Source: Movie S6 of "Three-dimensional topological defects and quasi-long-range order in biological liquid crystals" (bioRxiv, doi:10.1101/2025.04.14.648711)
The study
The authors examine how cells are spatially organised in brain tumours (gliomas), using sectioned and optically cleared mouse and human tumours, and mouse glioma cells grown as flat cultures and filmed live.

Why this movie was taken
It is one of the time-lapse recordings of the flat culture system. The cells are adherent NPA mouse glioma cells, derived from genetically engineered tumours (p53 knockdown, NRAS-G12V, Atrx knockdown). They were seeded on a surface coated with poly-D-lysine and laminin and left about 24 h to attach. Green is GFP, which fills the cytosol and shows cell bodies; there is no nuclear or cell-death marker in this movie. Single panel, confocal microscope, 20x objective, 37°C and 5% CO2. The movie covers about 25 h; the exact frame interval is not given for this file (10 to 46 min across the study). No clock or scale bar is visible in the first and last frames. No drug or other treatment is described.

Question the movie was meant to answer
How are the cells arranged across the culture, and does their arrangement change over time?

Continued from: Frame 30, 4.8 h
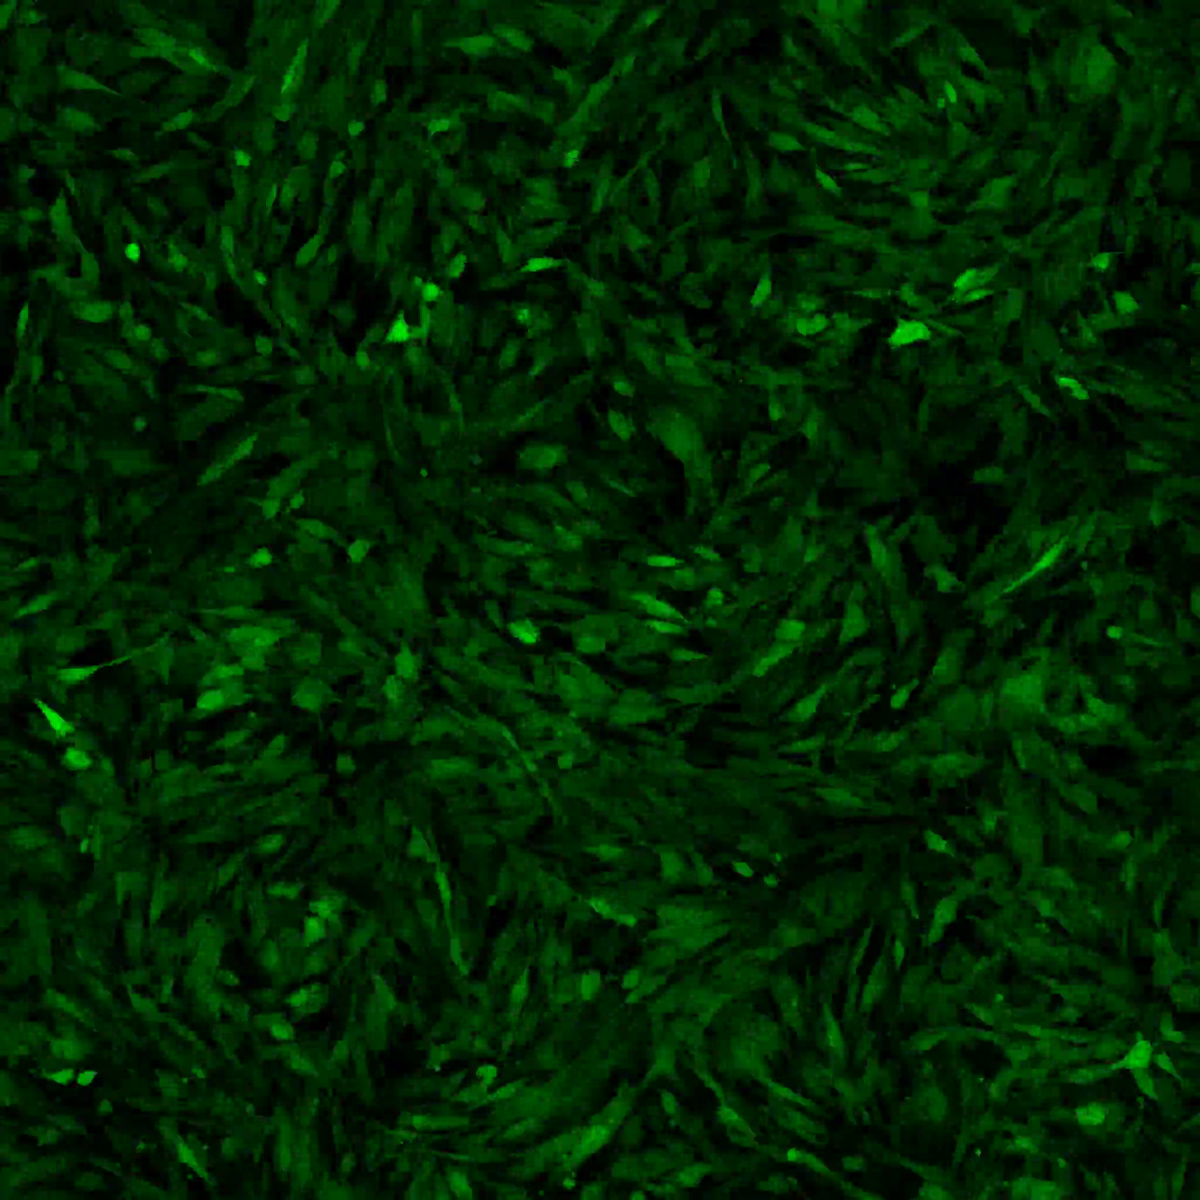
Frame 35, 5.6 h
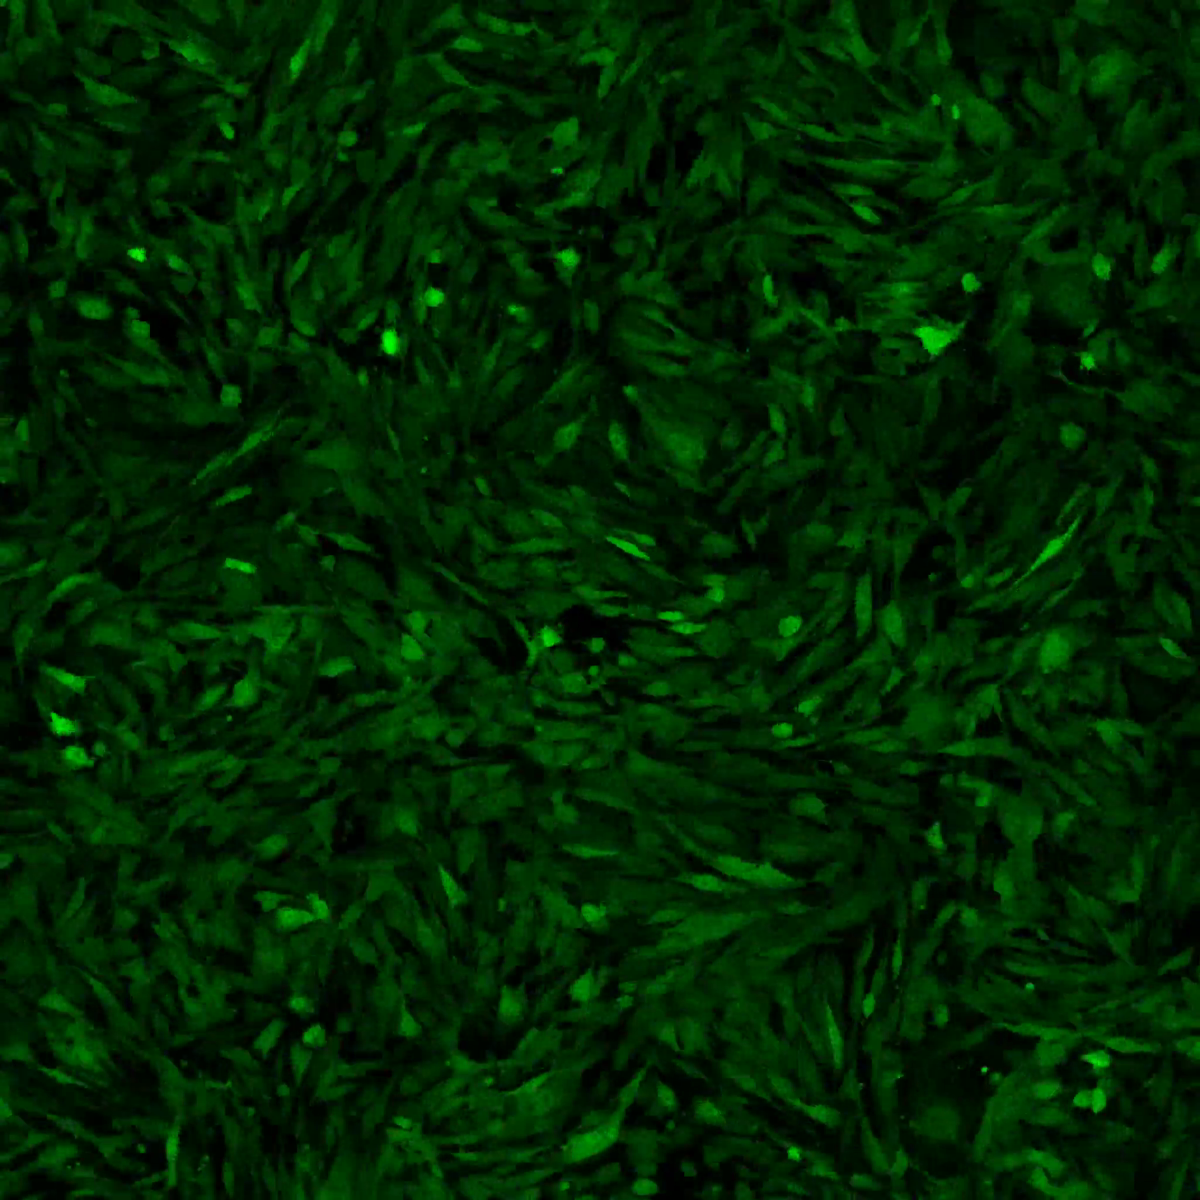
The glioma cells keep their curved order around the broad cell above the central band, even as a new gap breaks into the band itself. That broad cell spreads into a wide fan while slim neighbours bow along both its sides. At the band's right-hand border, cells stand steeply with thin processes, extending the bowl-shaped arc upward. Contact guidance around a well-spread cell could produce this bend. I still see no clear rotation or shared flow.

From about 5.1 h, cells in the left half of the band part and the space enlarges, with small round bodies and a bright branched cell at its rim. Contractile pulling or local cell loss would both fit. The older space beyond the right-hand border partly fills meanwhile.

The repeatedly rounding cell in the upper right shortens by 5.4 h but pushes out short processes again by 5.6 h, supporting adhesion cycles. In the upper left, two other bright cells that were broad or armed at 4.8 h become compact by about 5.4 h; mitosis, loosening or early death could each explain them. Low on the right, the star-shaped cell loses its arms, and a rounded neighbour is replaced by a lobed pair; division is possible, but so is overlap. The whorl low on the left is less distinct, so curved groups may be short-lived.

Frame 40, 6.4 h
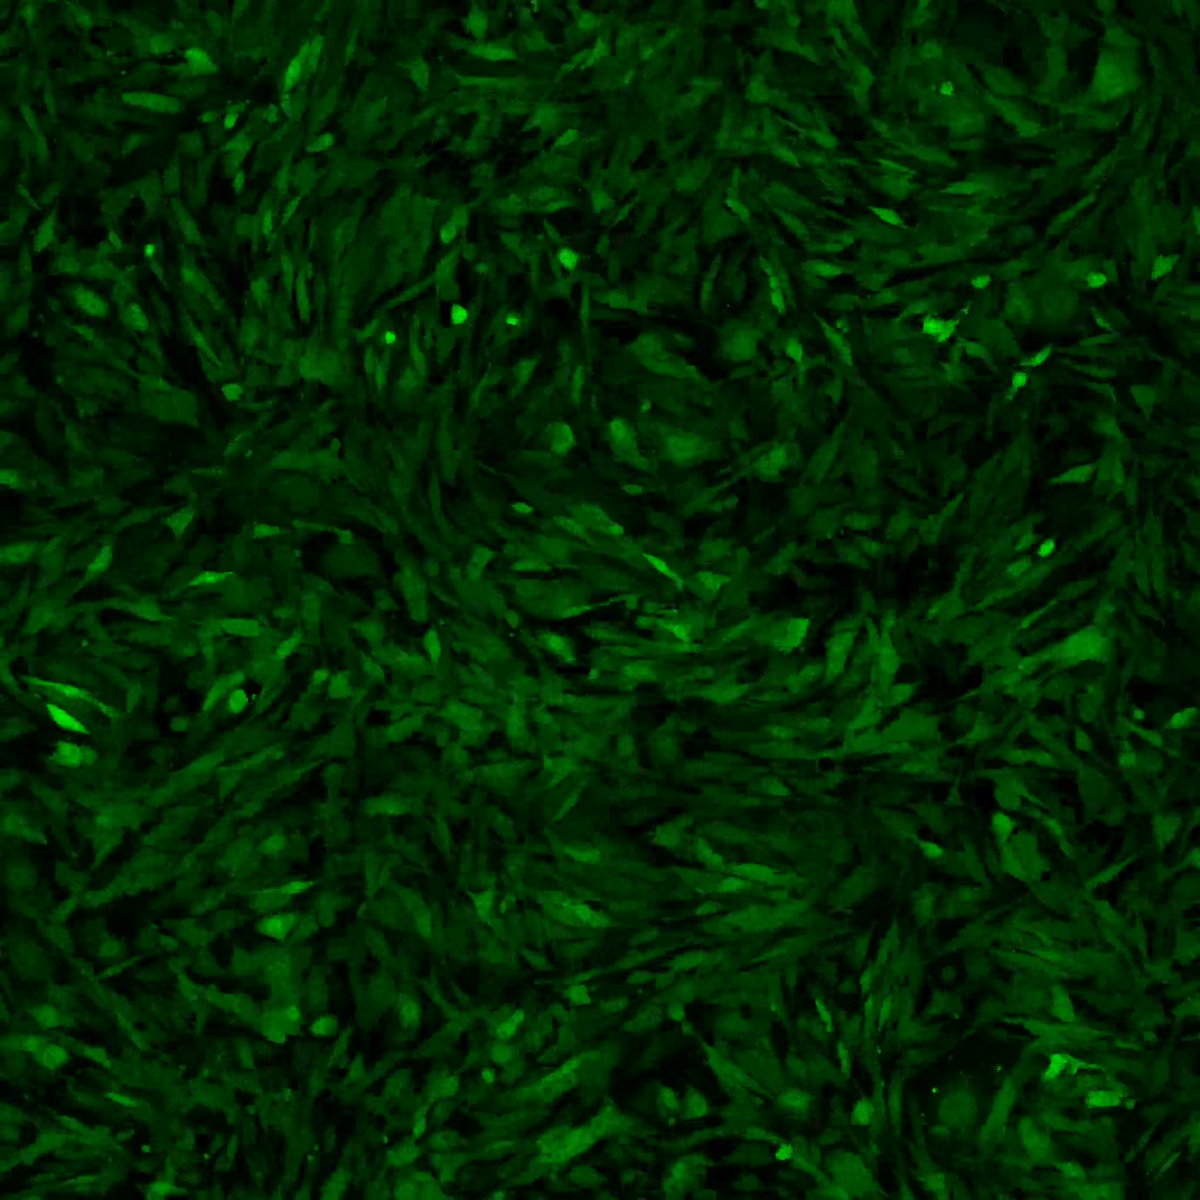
The glioma cells narrow the gap in the central band while keeping its curved order. The gap still gapes at 5.8 h, then aligned spindles extend over it and divide it into slits by about 6.1 h; narrow dark spaces remain beside a compact bright cell at 6.4 h. Narrowing within tens of minutes fits neighbours spreading into free laminin better than division. Space meanwhile opens beyond the band's right-hand border. The broad cell above loses its fan shape, yet the arc of slim cells beneath it persists, so the bend probably does not depend on that cell's outline.

On the left, a compact bright cell re-elongates by about 5.9 h and lies parallel to a slender neighbour. Low on the right, steep spindles still meet shallow-angled ones, so that orientation boundary survives although its brightest spindle shortens.

In the upper left, one of the two rounded bright cells turns ragged with small blebs beside a clearing at 5.8 h, and within about ten minutes shrinks to a smooth body of less than half its area. Apoptotic shrinkage is likely, though not proven. This is a different cell from the repeatedly rounding one in the upper right, which stays attached with short processes, so the adhesion-cycle reading for that cell stands.

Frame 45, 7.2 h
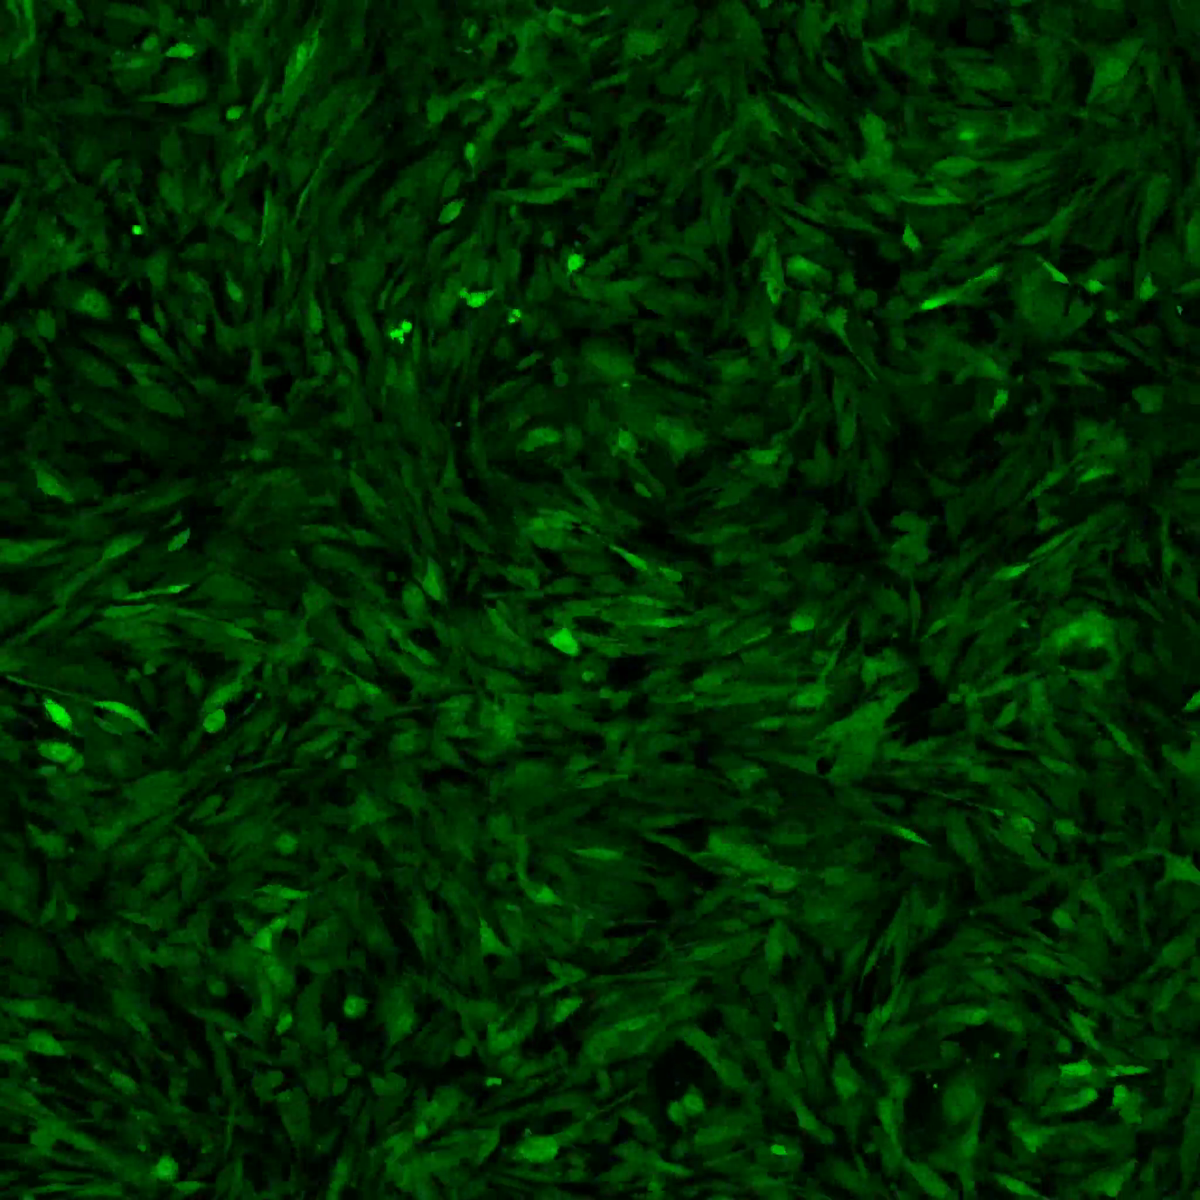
The glioma cells keep trading free space at the central band's right-hand border without losing the band's curved order. Small cells appear in the gap there from 6.6 h and largely cover it by 7.2 h, while a cell just below spreads into a broad, ragged sheet and a smaller gap opens beside it. Lamellipodial spreading on free laminin, with pulling on neighbours, probably explains this exchange.

Above and right of the band, a compact bright cell lengthens into a spindle parallel to its neighbours by about 6.7 h, consistent with contact guidance. On the left, the slender cell beside the bright spindle shifts its bulk away along its own axis, trailing a thin tail. This again links orientation to individual migration, but recognisable neighbours show no shared flow.

In the upper left, compact bright bodies break into clusters: one by about 6.9 h, another abruptly between 7.1 and 7.2 h. This fits apoptotic fragmentation and favours death over adhesion cycles for these cells. The surrounding alignment survives these small losses.

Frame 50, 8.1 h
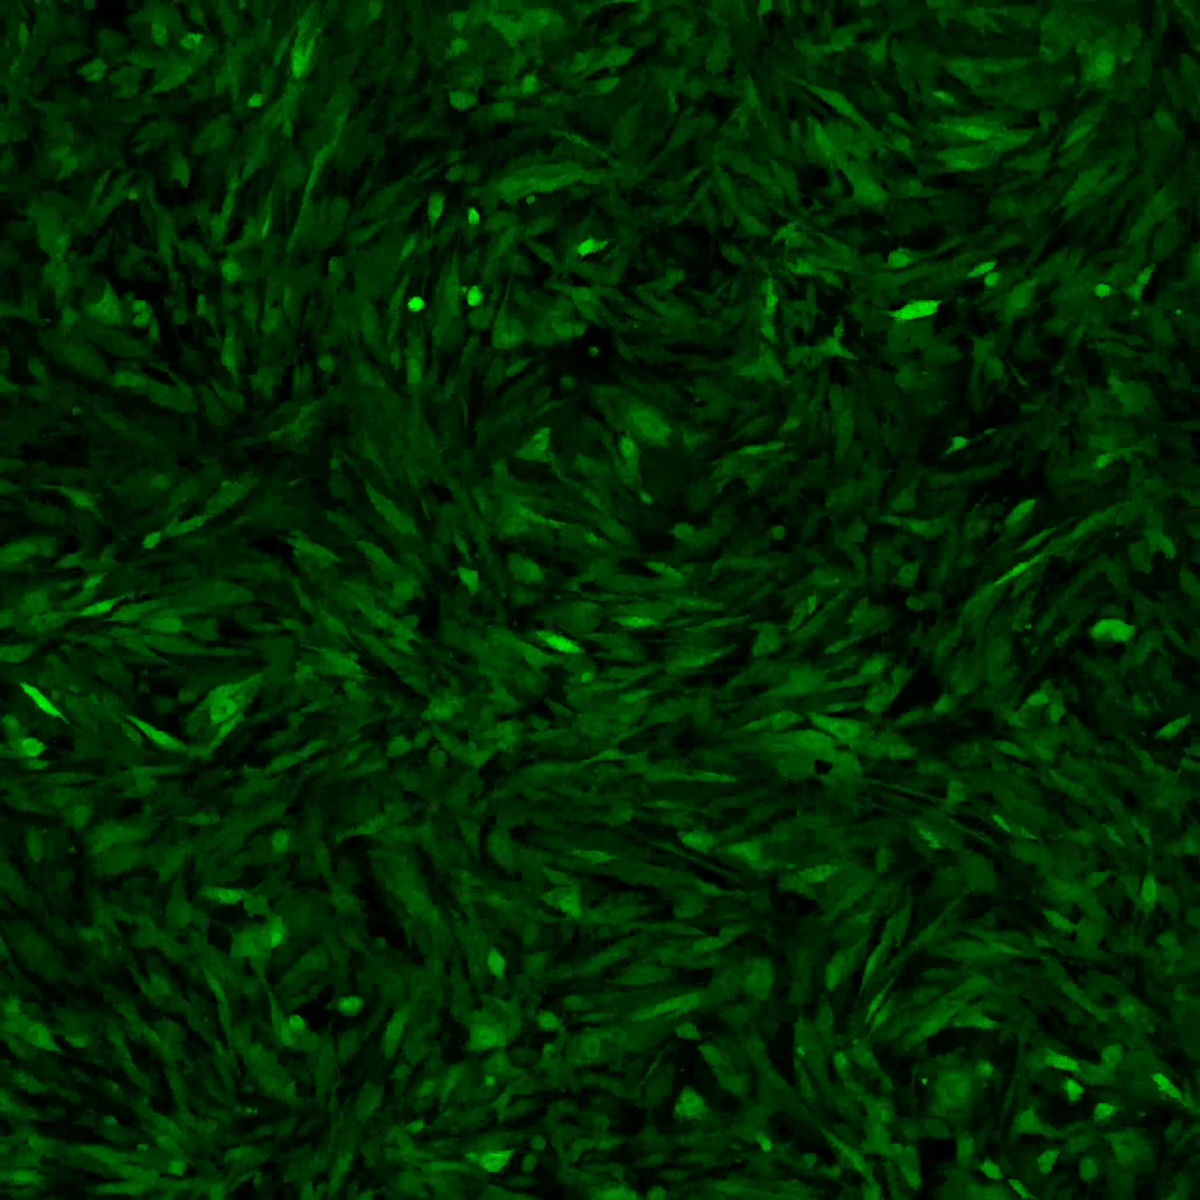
The glioma cells are tightening the curved pattern around the central band, and more cells now lie along it. A blunt bright cell in the band slims by 7.4 h and settles parallel to its neighbours, while beneath it long, thin cells now run side by side. On the band's right, spindles still sweep upward, completing the bowl. This supports contact guidance recruiting cells, though I see no collective flow.

Shape cycling continues. The spindle that lengthened above and right of the band shortens and thickens by 7.6 h, staying roughly along its axis, probably by actomyosin contraction. On the left, a rounded cell spreads into a broad polygon. Far right, a ring-like spread cell condenses by about 7.7 h; mitotic rounding or detachment would both fit.

In the upper left, one fragment cluster consolidates into a smooth round body by 7.6 h, so my fragmentation reading was too firm: blebbing or clumped remnants fit too. A small bright body above the band appears at 7.6 h and fades by 8.1 h inside a small clearing, perhaps a dying cell's remnant.

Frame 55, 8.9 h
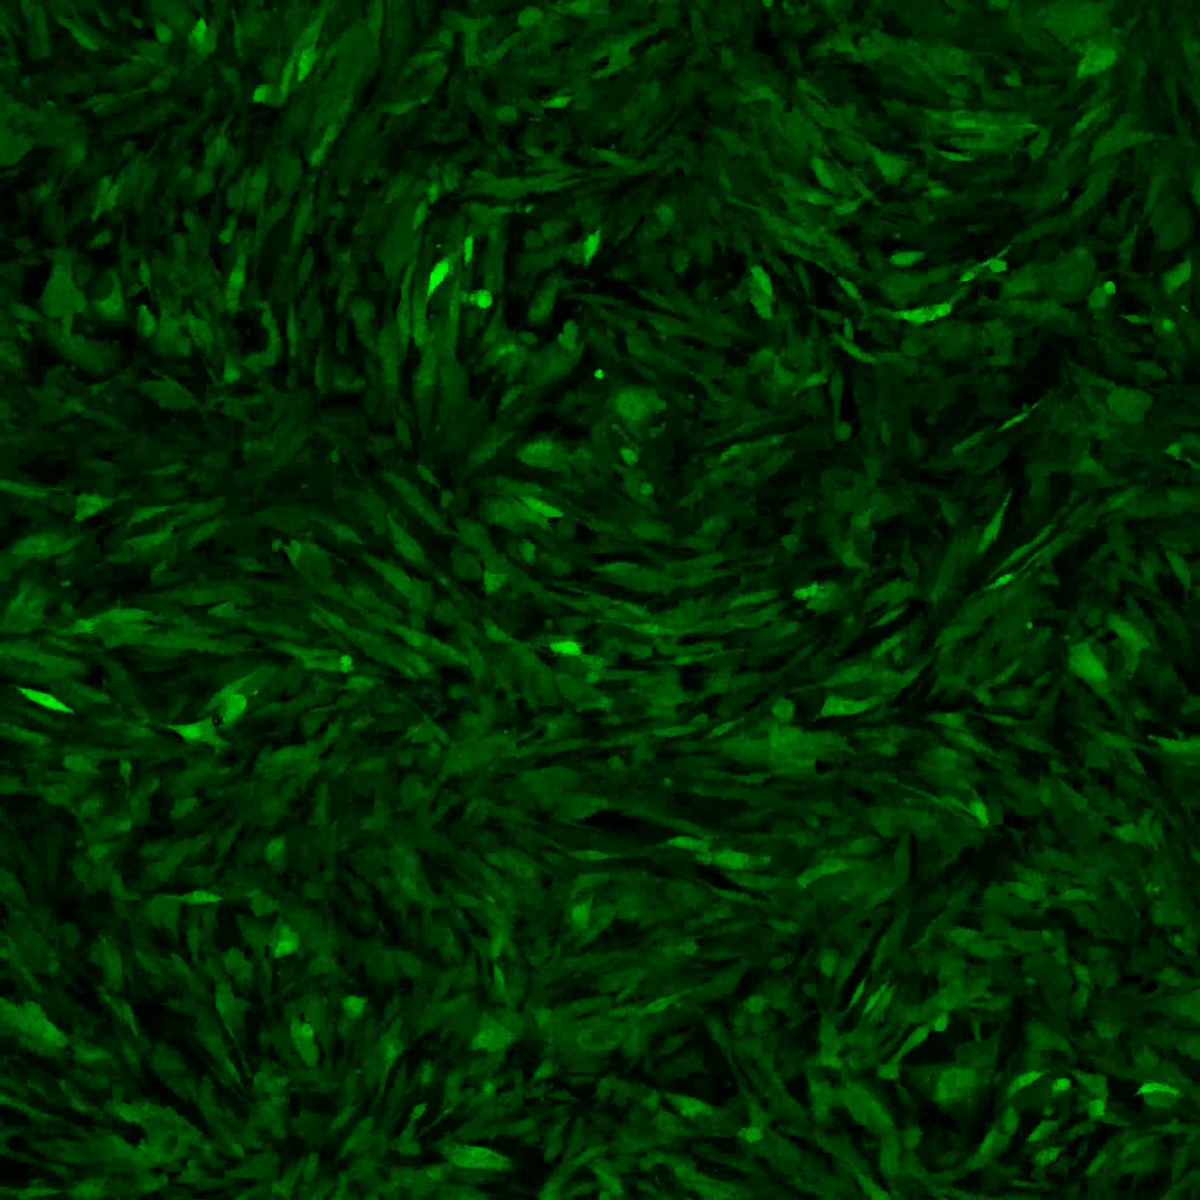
The glioma cells are extending their bowl-shaped arc into a broader, nearly circular whorl. Below its core, cells slim and stretch into long, closely stacked curves by about 8.6 h. Steep spindles line its left side, while others slope over the top and down the right. Broad and compact cells occupy the centre, where no single axis fits all neighbours. In other aligned cultures, such a swirl is described as an orientational defect; crowding and contact guidance could build one here. The bright band cell barely moves, so the curved order still does not demonstrate rotation.

In the upper left, the smooth round cell turns oval by 8.4 h and is a spindle by 8.6 h, lying parallel to its neighbours. This recovery argues against my earlier death reading for that cell, favouring reversible rounding or mitotic exit; its neighbour stays compact. The small bright body inside the ring is visible again from 8.2 h, so it had not been lost. The clearing around it fills as surrounding cells spread, though it could still be a dying cell's remnant.

